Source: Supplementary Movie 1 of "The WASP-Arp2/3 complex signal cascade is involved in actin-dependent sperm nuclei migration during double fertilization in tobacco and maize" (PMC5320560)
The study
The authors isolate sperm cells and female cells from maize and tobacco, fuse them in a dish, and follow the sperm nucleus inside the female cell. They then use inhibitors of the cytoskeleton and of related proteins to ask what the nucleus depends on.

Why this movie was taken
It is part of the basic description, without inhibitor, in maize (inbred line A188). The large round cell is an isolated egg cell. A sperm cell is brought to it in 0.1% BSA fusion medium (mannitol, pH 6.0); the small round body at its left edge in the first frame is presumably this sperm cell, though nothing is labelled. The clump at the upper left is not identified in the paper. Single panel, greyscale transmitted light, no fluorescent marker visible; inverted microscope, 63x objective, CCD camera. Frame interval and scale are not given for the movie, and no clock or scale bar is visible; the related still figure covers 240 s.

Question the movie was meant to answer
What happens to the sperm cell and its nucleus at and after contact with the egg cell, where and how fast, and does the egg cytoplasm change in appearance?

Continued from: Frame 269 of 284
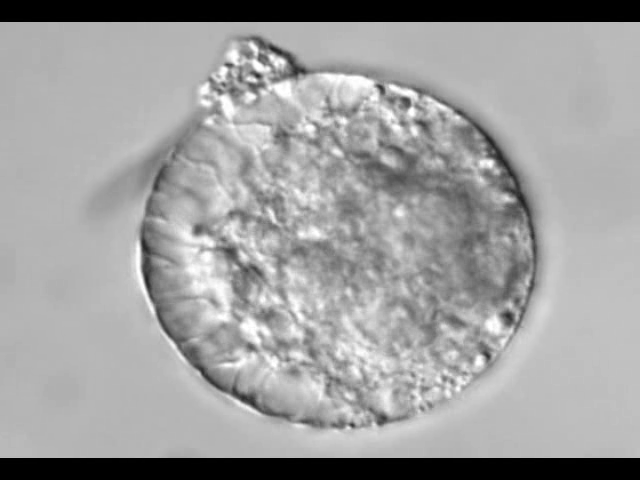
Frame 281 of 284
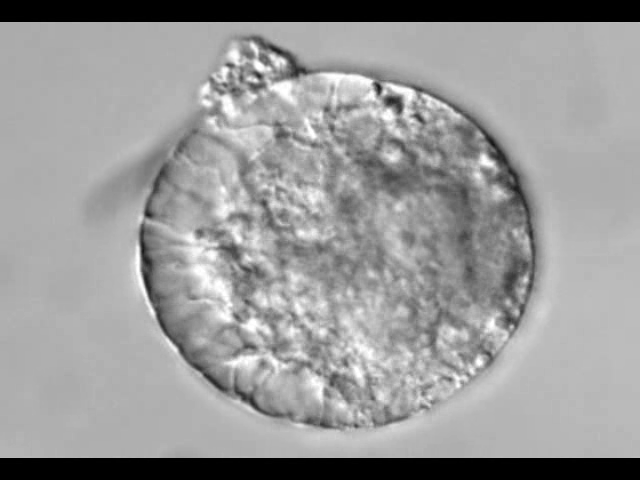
The egg gathers granular cytoplasm into a rounded domain inside the clump-side vacuole, while the sperm nucleus remains untraceable. Dark, curved edges form around the granules from about frame 275 and are clearest by frame 281, with a finer-grained zone capping them toward the clump. The whole domain is about a fifth of the egg's width, clearly larger than the sperm was. It assembles in place with no track from the entry site, so it is more likely regrouped organelles, or perhaps cytoplasm around the egg nucleus, than the sperm nucleus; no nuclear envelope is resolved, and similar bodies dispersed earlier.

The granule that crept inward stops at the granular border and pales there, so its transport was brief. The parallel streaks nearby lose definition, while one cortical strand stays anchored, probably on actin. A ring-like body, probably a small vacuole, sharpens deeper inside, where a slight focus change may contribute. The egg's outline holds, and still no coordinated response to fusion is evident.

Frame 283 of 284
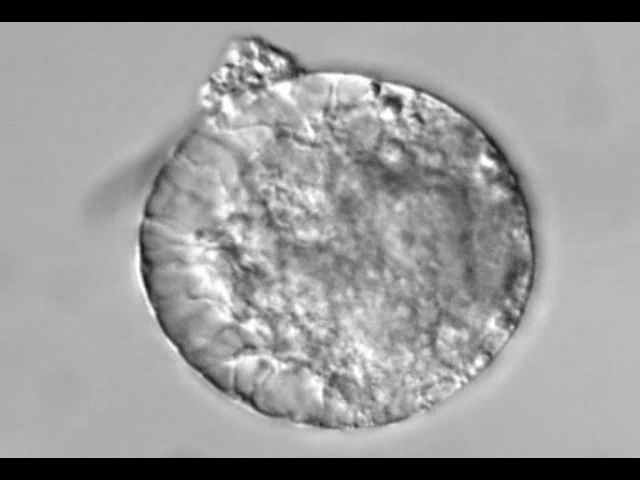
The egg shows no clear rearrangement over these two frames. The granular domain inside the clump-side vacuole keeps its curved edges, the radial strands stay anchored in the entry-side cortex, and the ring-like body holds its place. That fits the slow pace of actomyosin remodelling seen since fusion, although so short an interval cannot show whether the domain is more durable than earlier groupings.

Deeper in, a paler, finer-grained zone with a small dark spot could be the egg nucleus and its nucleolus, but its boundary is too blurred to tell. As the movie nears its end, the sperm's entry remains the one abrupt event. The sperm nucleus has not been traced from the entry site, so neither its arrival nor its failure to move can be claimed, and the steady egg outline still gives no sign of a coordinated response.

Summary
An isolated maize egg fused with the presumed sperm cell, then slowly rearranged its cytoplasm without a traceable sperm nucleus. Times are frame numbers, because the interval is unknown, and about half the frames repeat the one before. Through frame 29 the sperm stays round against the egg's vacuole-rich side, while the egg's organelles and strands already drift. Between frames 29 and 32 it flattens into the egg surface, as expected when a fusion pore opens and widens. Its contents lie in a pocket that indents the neighbouring vacuole. The pocket changes shape abruptly at frame 38, probably across a recording gap. A small grainy body inside it then stays almost still until about frame 77 and loses its outline by about frame 88, while the pocket's inner wall starts to creep inward. Vacuoles then change shape and strands form and dissolve, while granules gather and disperse. Actomyosin, known to drive such motion in plant cells, probably contributes, but focus changes do too. By frame 283 the entry-side cortex is crossed by nearly parallel radial strands. The egg stays intact and rounded throughout.

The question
The movie answers this partly. It clearly shows the sperm merging at its contact site, in two successive image steps (frames 29 to 32), and its contents held there, at a nearly constant depth, until about frame 77. It does not show where or how fast the sperm nucleus moves: the grainy body may include it but has no nuclear outline, nothing is seen leaving, and no later body has a continuous path from it. The inner wall's creep, about 0.4 of the sperm's diameter by frame 138, cannot be equated with nuclear movement. The small granule seen from frame 211 travels outward, then returns inward by frame 269, so it is probably an organelle. Thus neither migration nor lasting arrest can be claimed. The egg cytoplasm changes in appearance, especially near entry (compare frames 1, 150 and 283), but it was moving before fusion, so a fertilization response is not established.

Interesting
First, the fused sperm contents deform a vacuole and stay compact at the cortex before losing their outline (frames 32 to 88). The vacuole may delay or redirect the nucleus. The holding is fairly certain, the delay of the nucleus speculative. Label sperm chromatin and the vacuole membrane, and compare entry at vacuole-rich and granular sites.

Second, entry-side strands are irregular at frame 56 but finer and more parallel by frame 283. This could mean the egg's actin reorganizes after fusion. Confidence is low to moderate: radial strands were also present before fusion, overall radial alignment rises only slightly afterwards, and focus varies. Image labelled actin in three dimensions, in fused and unfused eggs, with and without actin or myosin inhibitors.

Third, granules repeatedly gather into rounded bodies and disperse (frames 131 to 150, 201 to 221), with another present at frame 283. These may be transient plastid or mitochondrial clusters; confidence is low to moderate. Label both organelles and the egg nucleus, and take focal stacks to exclude passage through focus.

